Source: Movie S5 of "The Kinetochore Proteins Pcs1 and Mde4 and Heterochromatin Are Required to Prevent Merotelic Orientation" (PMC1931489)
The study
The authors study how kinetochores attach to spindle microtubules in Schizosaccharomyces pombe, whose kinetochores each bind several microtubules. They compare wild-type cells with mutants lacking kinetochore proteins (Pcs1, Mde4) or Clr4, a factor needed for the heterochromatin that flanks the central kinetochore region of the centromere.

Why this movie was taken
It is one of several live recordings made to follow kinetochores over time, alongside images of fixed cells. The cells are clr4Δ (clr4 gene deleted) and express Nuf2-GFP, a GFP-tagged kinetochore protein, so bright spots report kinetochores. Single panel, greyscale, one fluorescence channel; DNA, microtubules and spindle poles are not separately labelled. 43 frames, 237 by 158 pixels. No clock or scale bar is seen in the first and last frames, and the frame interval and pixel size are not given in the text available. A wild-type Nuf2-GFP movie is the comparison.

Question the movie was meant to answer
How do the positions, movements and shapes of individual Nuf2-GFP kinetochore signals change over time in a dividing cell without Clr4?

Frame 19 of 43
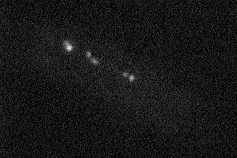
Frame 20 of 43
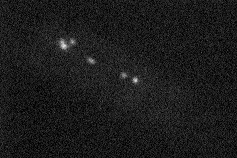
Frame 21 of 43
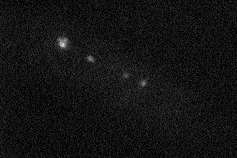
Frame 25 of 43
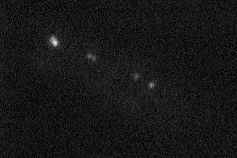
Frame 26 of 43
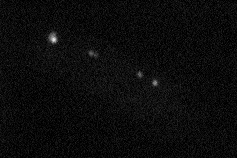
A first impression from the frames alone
Late kinetochores reach their poles at two very different speeds: one snaps, the other creeps. Seen: between frames 19 and 20 a middle Nuf2-GFP focus is replaced by one beside the tip-end group. If it is the same kinetochore, its distance to that group roughly halved in one frame (about 10 movie pixels, by eye), and by frame 21 it had merged. The inner far-end focus instead closed its gap to the outer one smoothly, from about 19 pixels at frames 21-23 to merger near frame 37, or roughly 1-1.5 pixels per frame. That is several-fold slower, without jumps. Established: merotelic attachments can be corrected during anaphase as the spindle elongates. Inference: the fast case may be sudden release of a sister or opposing link with recoil. The slow case may be motion against residual opposing microtubules that slip or shorten. If so, speed profile could diagnose attachment state without labelled microtubules. The earlier notes report both arrivals but do not compare them as two modes.

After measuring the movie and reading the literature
One late kinetochore jumps, another creeps poleward
In one dividing fission yeast cell lacking Clr4, a late kinetochore reached its pole within about a minute while another took about six, but across seven late approaches in five movies the largest steps fit neither two clear speed classes nor a proven continuum, and at least two kinetochores moved both slowly and fast.

What could not be tested comes first. Microtubules and poles are not labelled, and wild-type kinetochores could not be tracked one by one. So neither the attachment of these kinetochores nor the normal speed of anaphase was measured.

What is seen is a real contrast in one cell. Between frames 19 and 20 a focus about 22 pixels from the tip group is replaced by one 9.5 pixels away, merged a frame later. At 30 s per frame and a pixel size estimated from the scale bar, that is about 1.5 um/min. Signal share falls in the middle (0.28 to 0.17) and rises at the tip (0.44 to 0.54), so one kinetochore probably moved. At the far end a gap first opened from 7 to 19 pixels, held until about frame 24, then closed at about 0.16 um/min.

Does this make two modes? I counted seven late approaches in five movies, two here and five in mmc2, mmc4, mmc5 and mmc7. Five of seven include a step of 9 pixels or more, one is intermediate (mmc4, at most 4.8) and one is slow throughout (this cell's creeper). The gap between 4.8 and 9.4 pixels counts against my earlier claim of a continuum, which I withdraw. Against fixed classes, at least two of seven show both speeds: in mmc2 one laggard closes 2 to 3 pixels per frame, then 12, after its split signal rounds up, and in mmc7 one steps 9 pixels, then about 2, though that track is noisy. In mmc5 a stalled laggard steps 9 pixels. Seven events cannot decide between switching and graded speed.

My explanation, an inference at about 60%, is one kind of poleward movement, fast when unopposed or released, slow when opposed by microtubules from the wrong pole. The snap falls when the cell is separating: another middle-to-tip transfer came one frame earlier, and the outer far focus moved poleward at the same time.

The source paper already proposes that lost connections let kinetochores recoil and move to the pole. Fig. S8B prints both arrivals without marking or measuring them. Human work ties lagging to stretched kinetochores and force balance. Courtheoux 2009 could not be read, so nothing here can be called unpublished. What is left is a small set of speeds, and the point that a laggard can change speed on its way.

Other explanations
1. Switching between a braked and a released state in the same kinetochore: about 20%. For: mmc2 second and mmc5 (2 of 7) go from slow or stalled to 9-12 px in one frame. Against: mmc4 speeds up gradually (1.4, 0.9, 1.8, 3.5, 4.5, 2.6, 4.7, 4.8 px); mmc7 goes fast then slow.
2. Two kinds of late kinetochore with fixed speeds, readable as attachment state (reader's reading): about 10%. For: nine-fold contrast here and the gap in largest steps. Against: at least 2 of 7 show both speeds.
3. Identity swap for the snap (a tip kinetochore moves out, the middle pair closes up): about 7%. Against: tip share rises as middle falls; focus bias not excluded.
4. Elastic recoil when a link breaks: cannot be separated from rival 1 at 30 s sampling. In mmc2 the split signal rounds up before the jump; 1 event.
5. Focus or projection artefact: about 3%; the slow gap closes over 11 frames.

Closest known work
Nearest opened: PMC1931489 (source): same frames printed, same release-and-recoil mechanism proposed; no speeds. What is left as new is only the measured speeds and speed changes in seven approaches. PMC8668953 (opened; commentary on Sen, Harrison et al. 2021, original not opened): human kinetochores graded by distance behind their cluster, stretched ones more persistently lazy; differs in organism and measure. PMC5966435 (passages opened): human cells, anaphase speed as a force readout and force balance on merotelic kinetochores; not laggard by laggard. PMC4294777 (passages opened): fission yeast centromere velocity in anaphase A plotted; no number recovered. PMC2779255 (Courtheoux 2009): attempted, not in the open collection; may already hold such speeds. Laser microsurgery in pcs1/clr4 cells (Rumpf et al.) is recalled from memory only; search did not find it.

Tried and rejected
My earlier title and claim that speeds are 'not two' and form a continuum were too strong: withdrawn, because largest steps leave a gap (4.8 to 9.4 px) and one approach (mmc5) had been left out. Identity swap: tested by group photometry, not favoured. Absolute intensity over time: rejected, frames are rescaled. Wild type as a speed control: a check shows sorting into two groups between frames 24 and 26 but no single track. mmc7 inner focus (about 12-19 px from its pole in most of frames 27-48, merged by 50) is not counted because foci become ambiguous. Not run: labelled microtubules, faster 3D imaging, laser cutting; impossible with these movies. Papers not openable: checks.

